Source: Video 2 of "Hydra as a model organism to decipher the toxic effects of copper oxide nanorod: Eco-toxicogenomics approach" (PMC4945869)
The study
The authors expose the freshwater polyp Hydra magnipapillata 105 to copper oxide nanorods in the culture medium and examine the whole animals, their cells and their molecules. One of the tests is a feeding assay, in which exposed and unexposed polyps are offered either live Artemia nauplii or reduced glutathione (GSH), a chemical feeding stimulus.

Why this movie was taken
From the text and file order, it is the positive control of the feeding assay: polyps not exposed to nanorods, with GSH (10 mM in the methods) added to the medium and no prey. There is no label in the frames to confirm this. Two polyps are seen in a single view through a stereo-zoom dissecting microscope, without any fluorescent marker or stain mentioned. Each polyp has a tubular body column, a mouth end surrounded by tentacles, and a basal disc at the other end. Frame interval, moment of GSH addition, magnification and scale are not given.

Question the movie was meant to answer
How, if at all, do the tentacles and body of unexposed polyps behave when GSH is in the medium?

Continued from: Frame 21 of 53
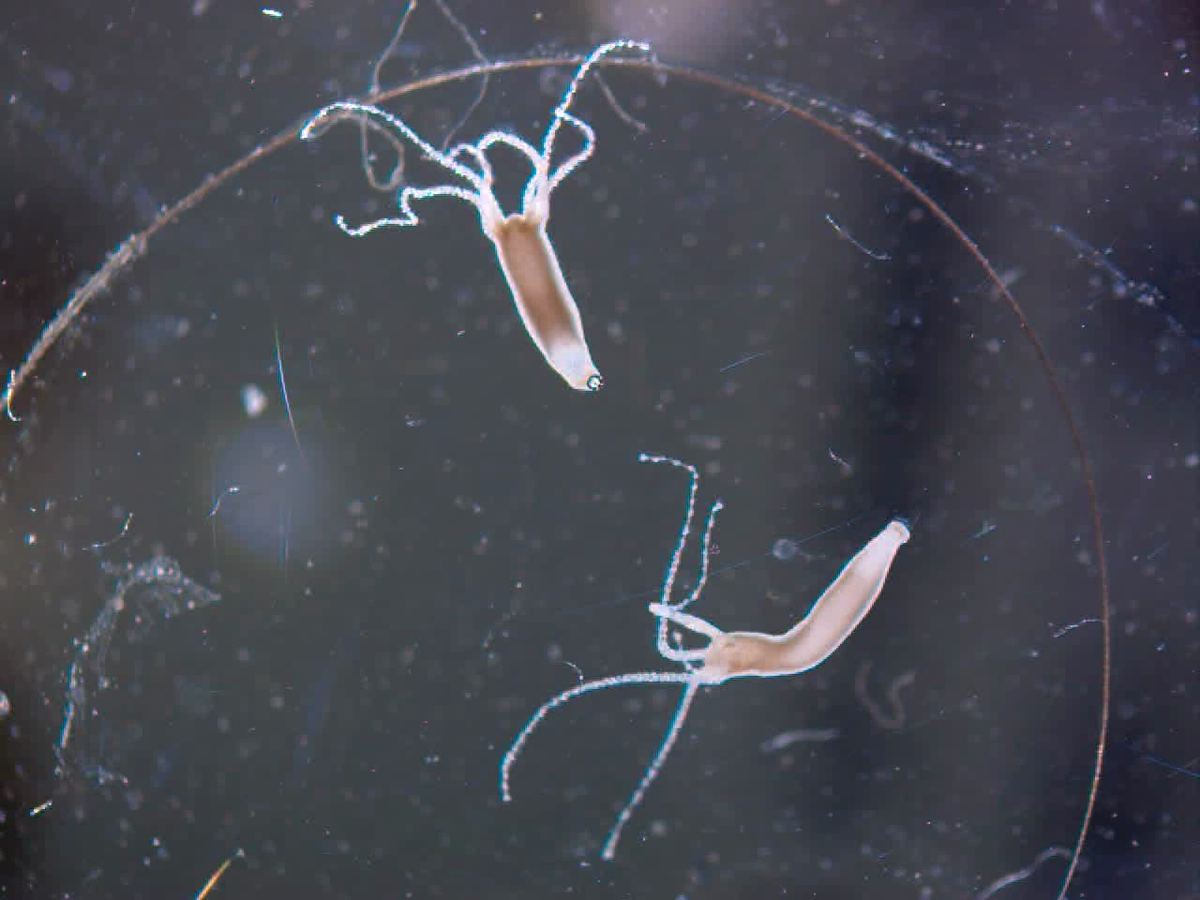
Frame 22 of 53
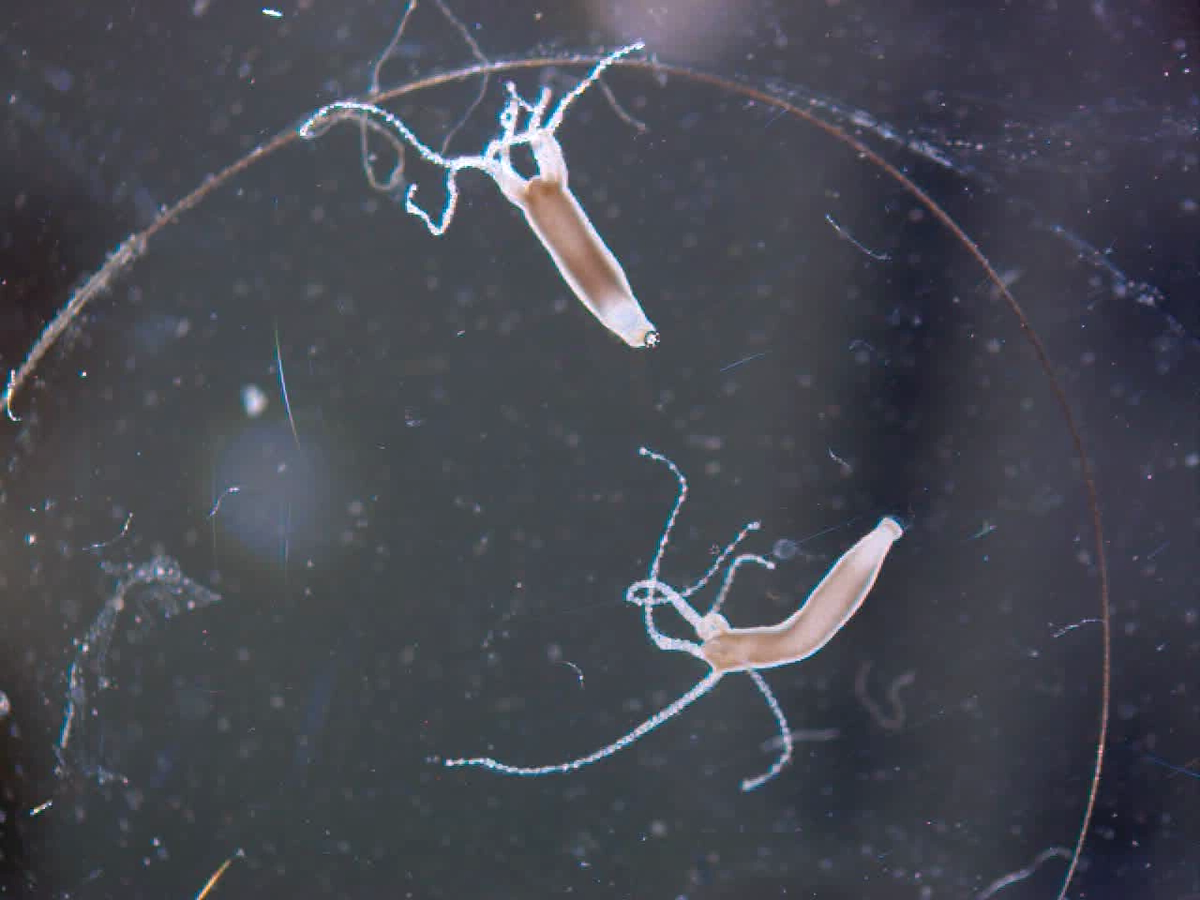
The once-slender polyp is now hauling itself along with a tentacle. Its head moves by about a quarter of its column length, and the loose foot follows, toward one of the two tentacle tips that had stayed in place, while its distance from the other tip hardly changes. The column keeps its length or lengthens slightly, so column contraction cannot explain the shift. The tentacle it moves toward shortens by about a fifth and its base thickens, as expected when ectodermal muscle contracts against a held tip. This strengthens the earlier guess that those tips adhere to the dish, perhaps through sticky stinging capsules. The arching tentacle drops to bridge the crown just above the hypostome, others shorten into short, upright crooks, and the zigzag tentacle's tip is drawn in further.

The neighbour writhes in a different pattern: its free pair spreads widely, one tentacle swinging back beneath the column and hooking, while the crossed tentacles form a small loop. A rounded bump now shows beside its head, either the hypostome or a foreshortened tentacle base. The animals are not synchronised, and neither visibly gapes or holds a tip at its mouth.

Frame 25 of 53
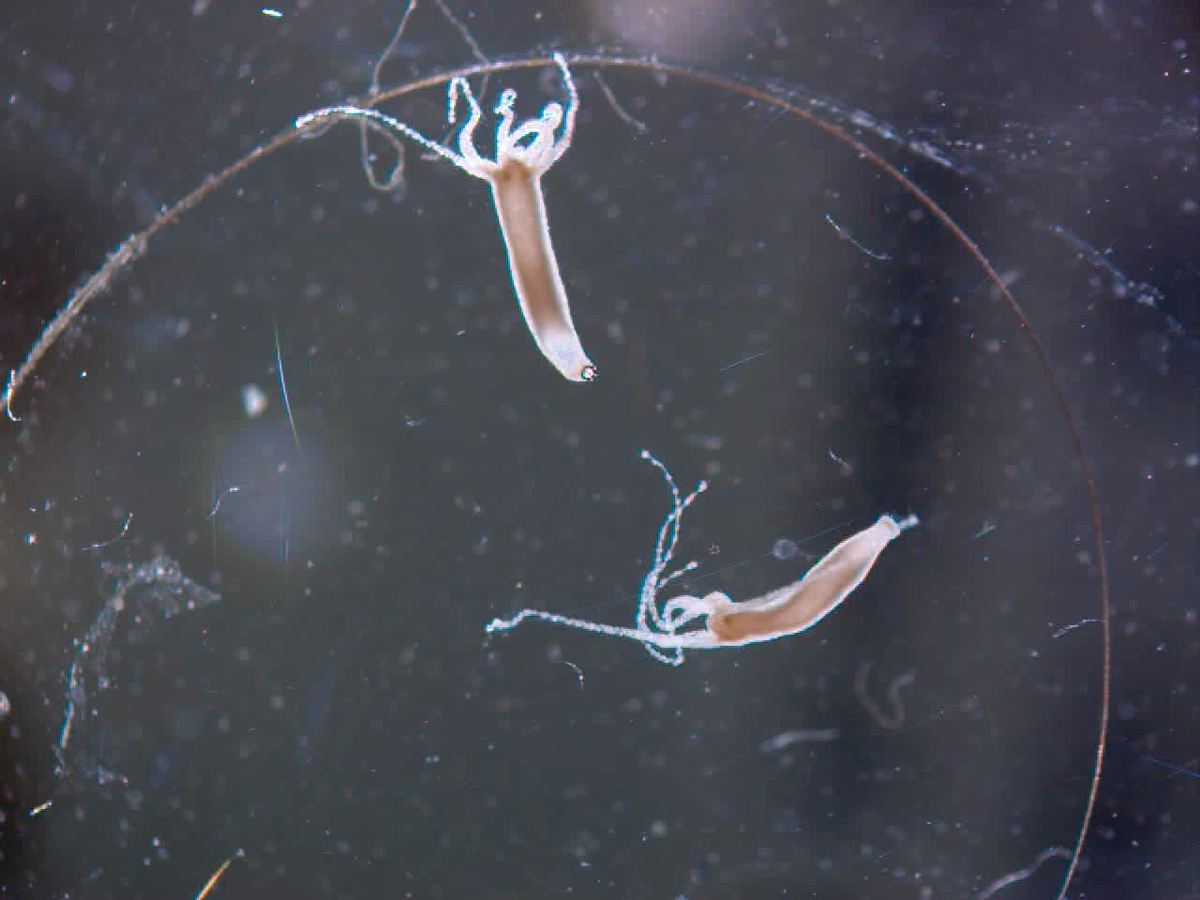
The once-slender polyp loses one of its tentacle holds: of the two tips that had stayed put, the one it was hauled toward lets go and its tentacle folds into a small loop, then partly straightens, while the other still holds. Its loose foot swings outward, then abruptly back through a wide arc, probably levered by changing pulls around the crown. The column meanwhile lengthens by roughly a sixth, so tentacle contraction still runs alongside column relaxation. The remaining tentacles shorten into upright crooks above the hypostome.

The neighbour's column does the reverse, quickly shortening by about a tenth and partly straightening on its fixed foot. One of its free tentacles sweeps back along the column until its tip reaches past the foot, away from the mouth, while another thickens into a tight arch beside the head. The bump seen earlier gives way to a rising tentacle, then returns, so it is more likely a bent tentacle base than the hypostome.

Writhing therefore persists in both crowns without prey, but no tip is held at a mouth and no gape is resolved.

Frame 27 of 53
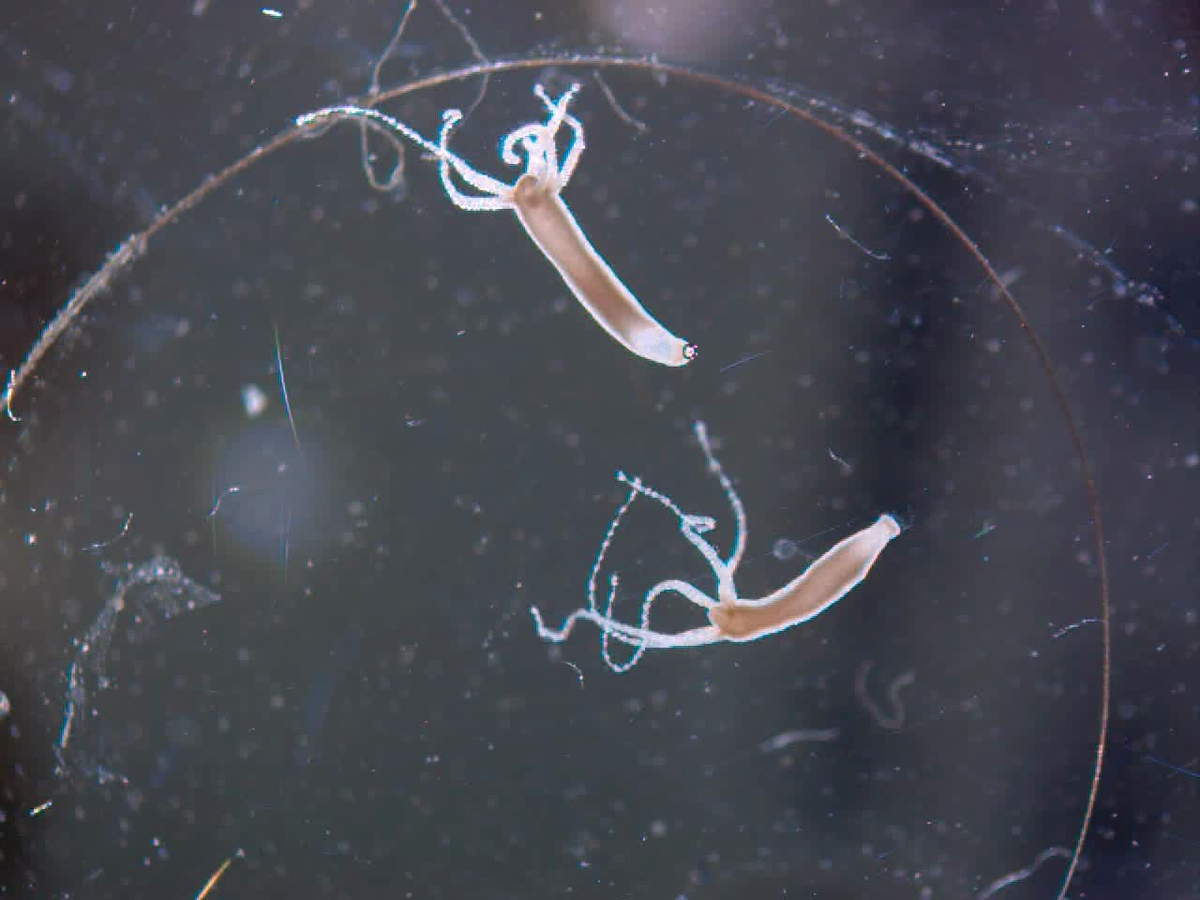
Both crowns keep writhing while both columns hold nearly constant length, so the activity is now almost wholly in the tentacle epithelial muscle. In the neighbour, the tentacle that lay back along the column swings off it and another now rises from the head. A small loop near one tentacle's tip is followed by a tight kink nearer mid-length, perhaps a contraction shifting along the same tentacle. The long leading tentacle shortens by about a third, then partly re-extends in a wavy form, so contraction and relaxation alternate quickly. Its tight arch opens wider rather than closing on the mouth.

In the once-slender polyp, the remaining held tip stays in place and its tentacle is drawn straighter as the head retreats slightly and the loose foot swings outward again; shifting pulls in the crown probably lever the body about this hold. Other tentacles curl into hooks, and a rounded, column-toned bump, probably the hypostome, shows between their bases. No gape or tip held at a mouth can be resolved.

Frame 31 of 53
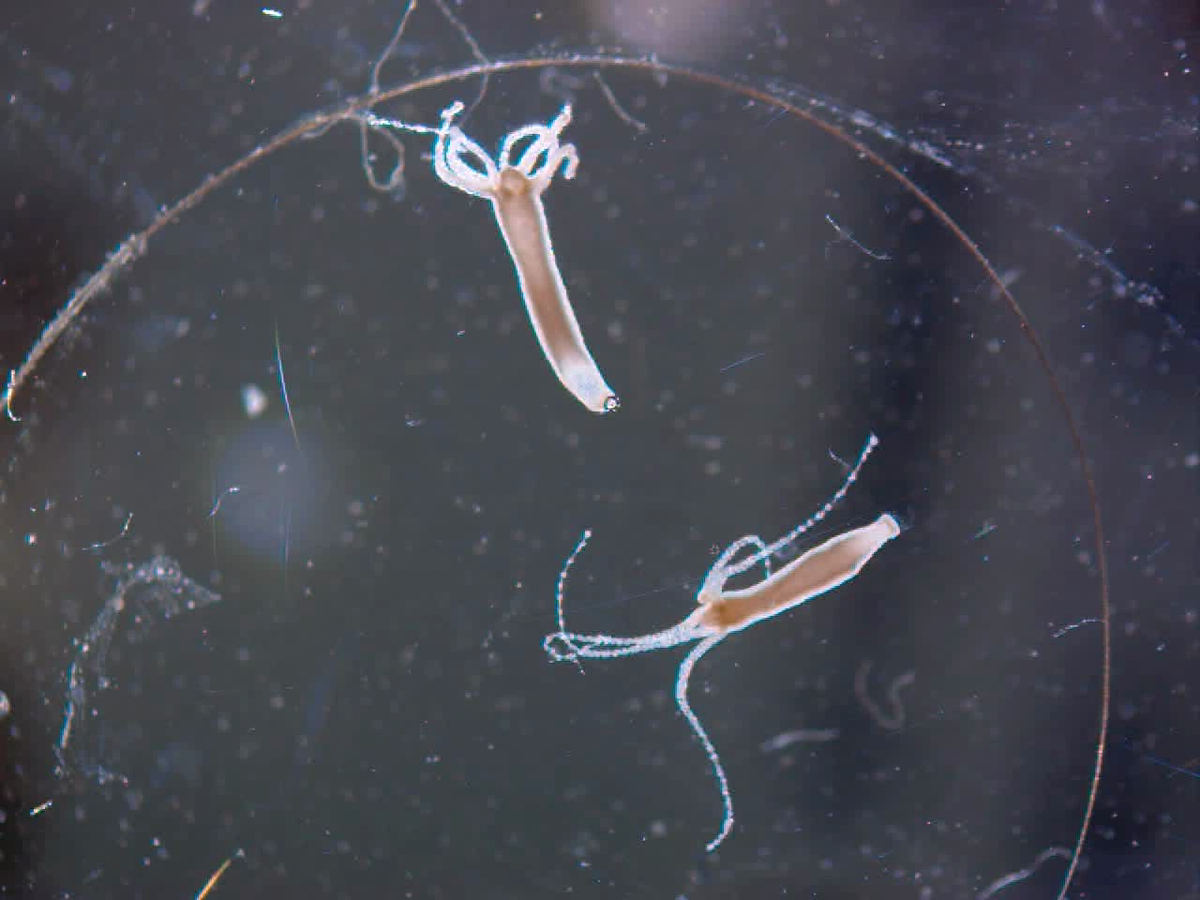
The once-slender polyp loses its last long tentacle hold: the held tip stays put for most of this interval, then releases and comes to rest about a quarter of a column length nearer the head as its tentacle shortens. The loose foot swings through a wide arc at the same moment while the column barely changes length, which supports the idea that crown pulls lever the body about that hold. The other tentacles, briefly spread wide, draw back into thick, short hooks arching on both sides of the hypostome. This crown is now more compact, but several tips still point outward and the visible dome shows no resolved gape.

The neighbour does nearly the opposite on its fixed foot. One tentacle straightens, then swings back along the column; another folds into an elbow beneath the head, then rapidly unfolds into a long, wavy extension. Such reversals suggest that each tentacle's muscle contracts and relaxes largely independently. Writhing thus persists without prey in both polyps, without a sustained mouthward posture.

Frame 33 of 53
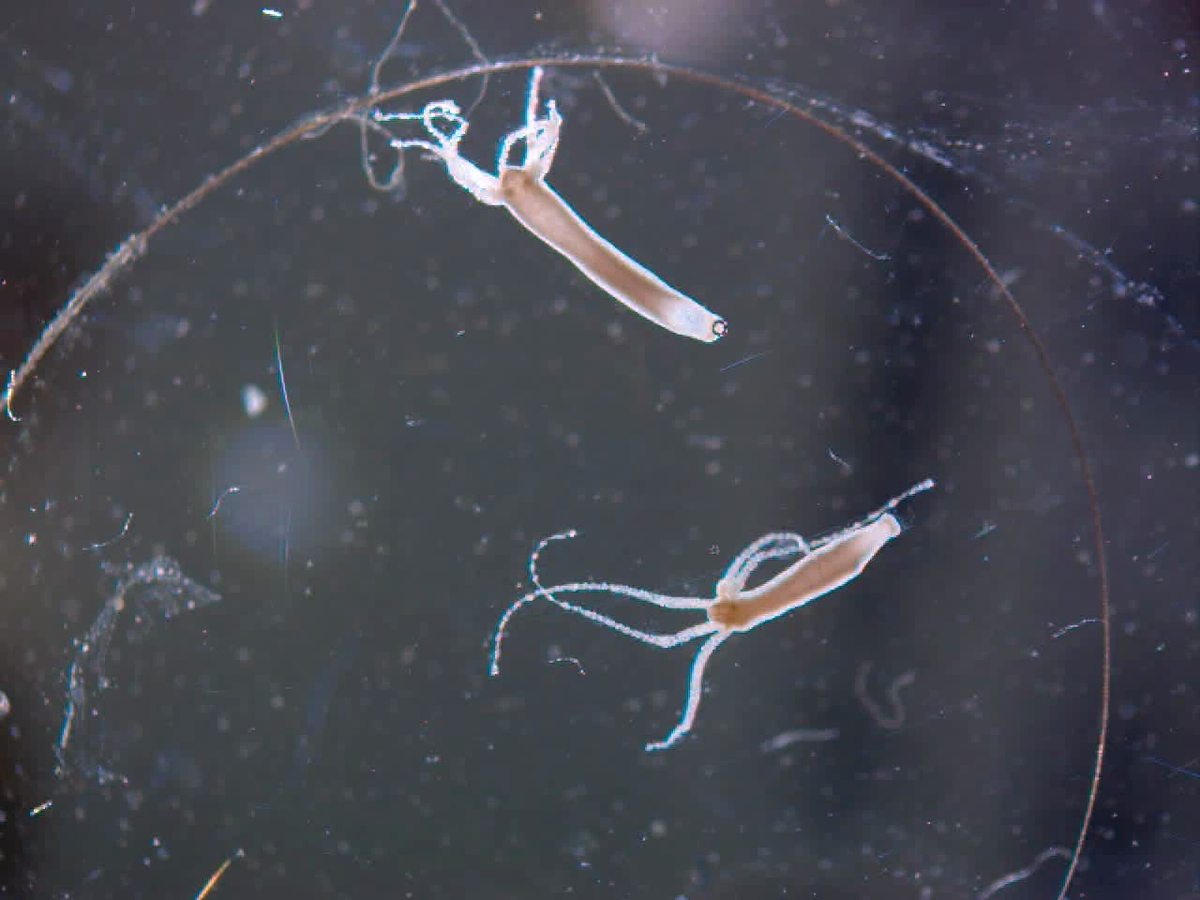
The once-slender polyp pivots about its head: the column holds almost the same length while the loose foot swings steadily through roughly 30 degrees. The thickened bases of the tentacles opposite the foot's swing meanwhile straighten into line with the column, so their pull probably rotates the animal. The tip that had let go stays almost exactly at its new resting place while the body turns, so it has probably gripped again, perhaps on the debris thread lying there. Farther out these tentacles curl into a small loop, while one on the opposite side unfolds from its hook and straightens outward.

On its fixed foot, the neighbour reverses quickly. Its long lower tentacle folds into a tight elbow beneath the head, then re-extends to about half its former length. The backswept tentacle and arch leave the column's side, probably folding over the column, then reappear. The leading pair spreads apart and crosses near the ends.

Writhing thus continues in both crowns while the columns barely change length. The elbow opens without capturing a posture at the mouth, and no gape is resolved.

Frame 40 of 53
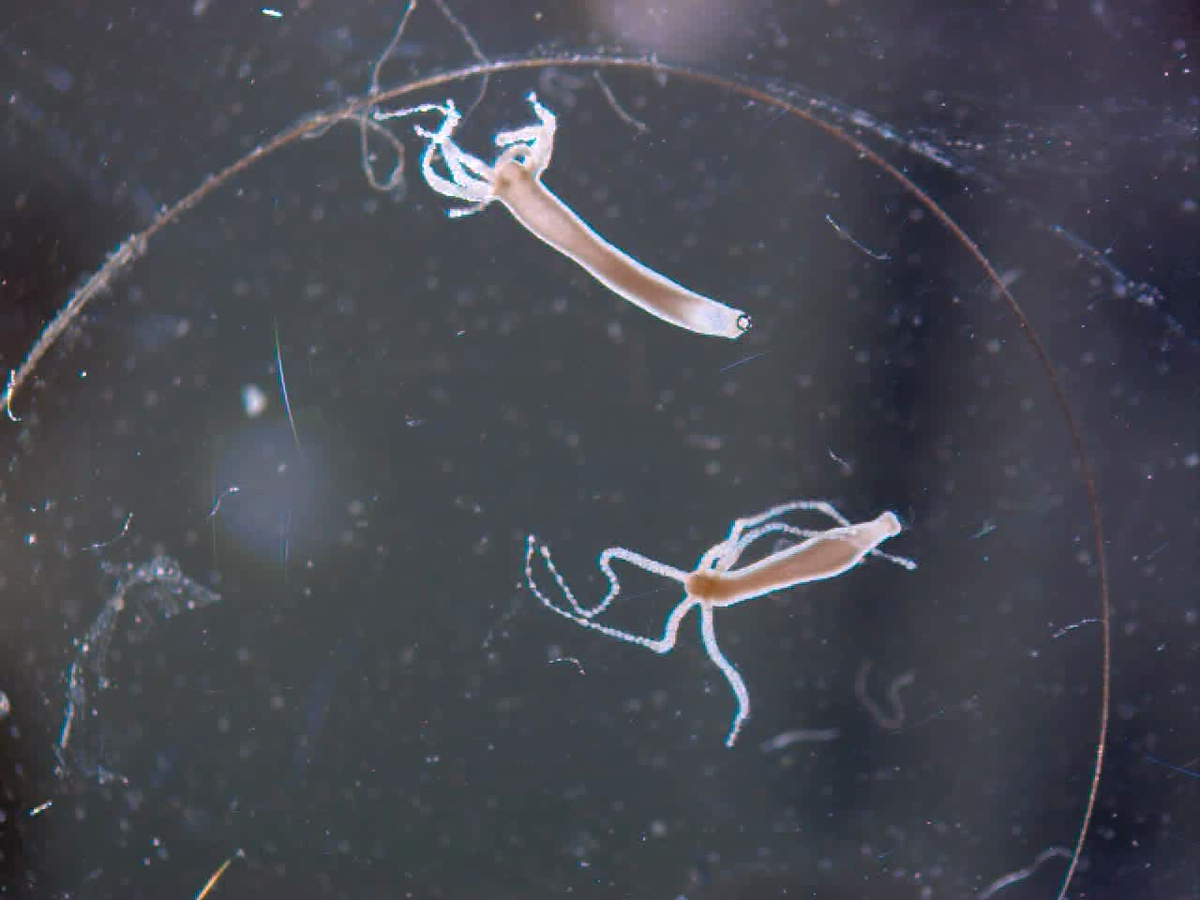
Tentacle muscle keeps driving fast, unsynchronised writhing in both polyps while the columns relax a little, each lengthening by roughly a tenth or less.

In the neighbour, the backswept tentacle lifts away from the column. One tentacle then folds across the column just behind the head, but within moments the folded tentacles reopen into long arches reaching back toward the foot, so this approach to the head is not held. Its leading tentacle first extends in a smooth arc, then kinks sharply near mid-length and ends as an S-shaped wave with the tip pulled in. The stretch nearest the head is thicker than the slender, beaded far end, suggesting stronger contraction of epithelial muscle there.

The once-slender polyp gathers its tentacles into thick, short hooks around the hypostome, one dipping briefly beside the column. Its re-gripped tip still holds its new place, which supports true attachment. Persistent activity without prey fits a GSH response, but neither crown settles into a mouthward posture and no gape is resolved.

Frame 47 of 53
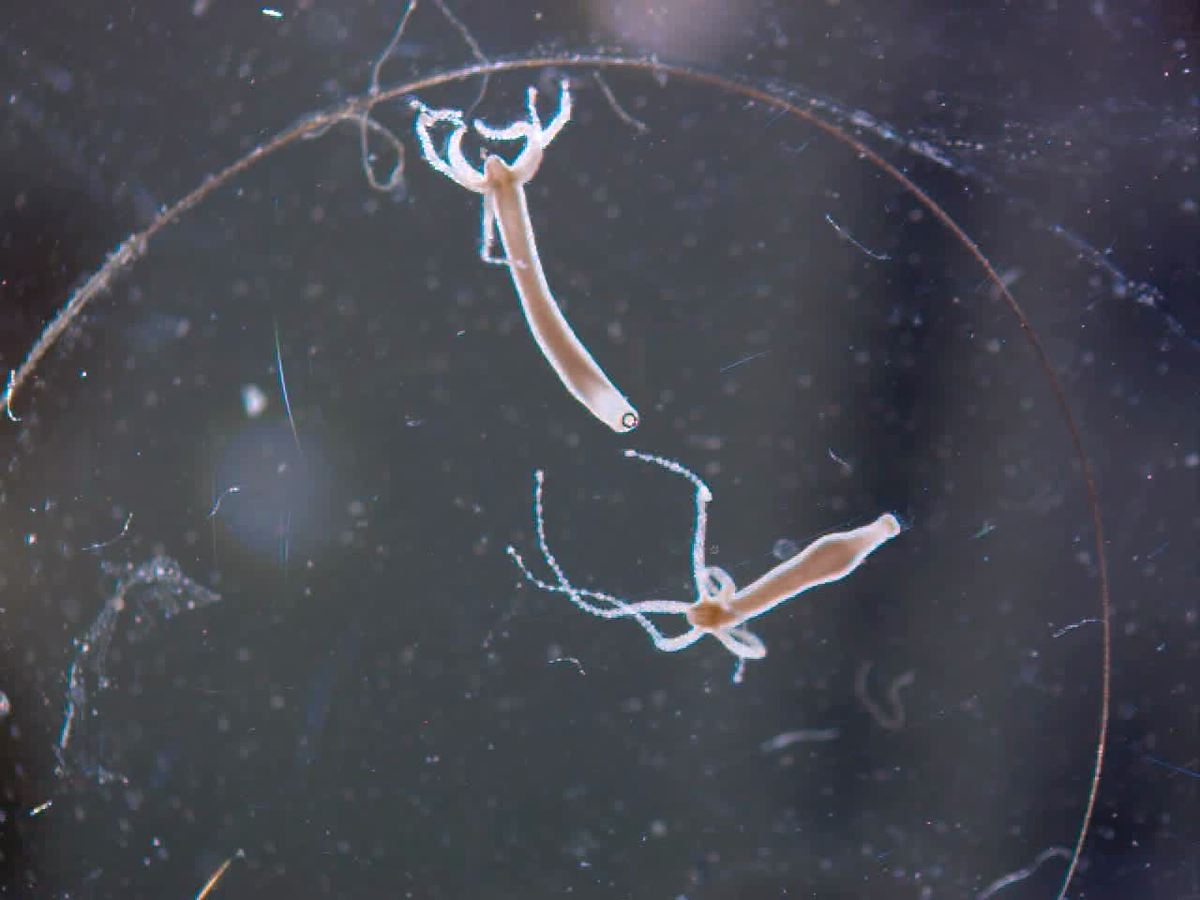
The neighbour's crown now splits its activity: two tentacles coil tightly against the head while three stay long. The long lower tentacle shortens abruptly into a folded loop, and one of the backswept tentacles folds over the column, crosses close to the head and ends as a small ring there. Such loops bring parts of the tentacles near the mouth, as in a GSH feeding response, but their tips are not clearly delivered to it. Another tentacle keeps a sharp mid-length elbow while its thin outer part swings around, so bending is again local. The column keeps its length, though its upper half looks narrower than the swollen lower half, perhaps because circular endodermal muscle pushes gut fluid footward.

The once-slender polyp's tentacles extend briefly, then hook again. Its loose foot drifts, then swings about 25 degrees as one tentacle lies back along the column and the re-gripped tip leaves its place; a lost hold probably released the body. The hypostome shows as a closed-looking cone, with no gape resolved.

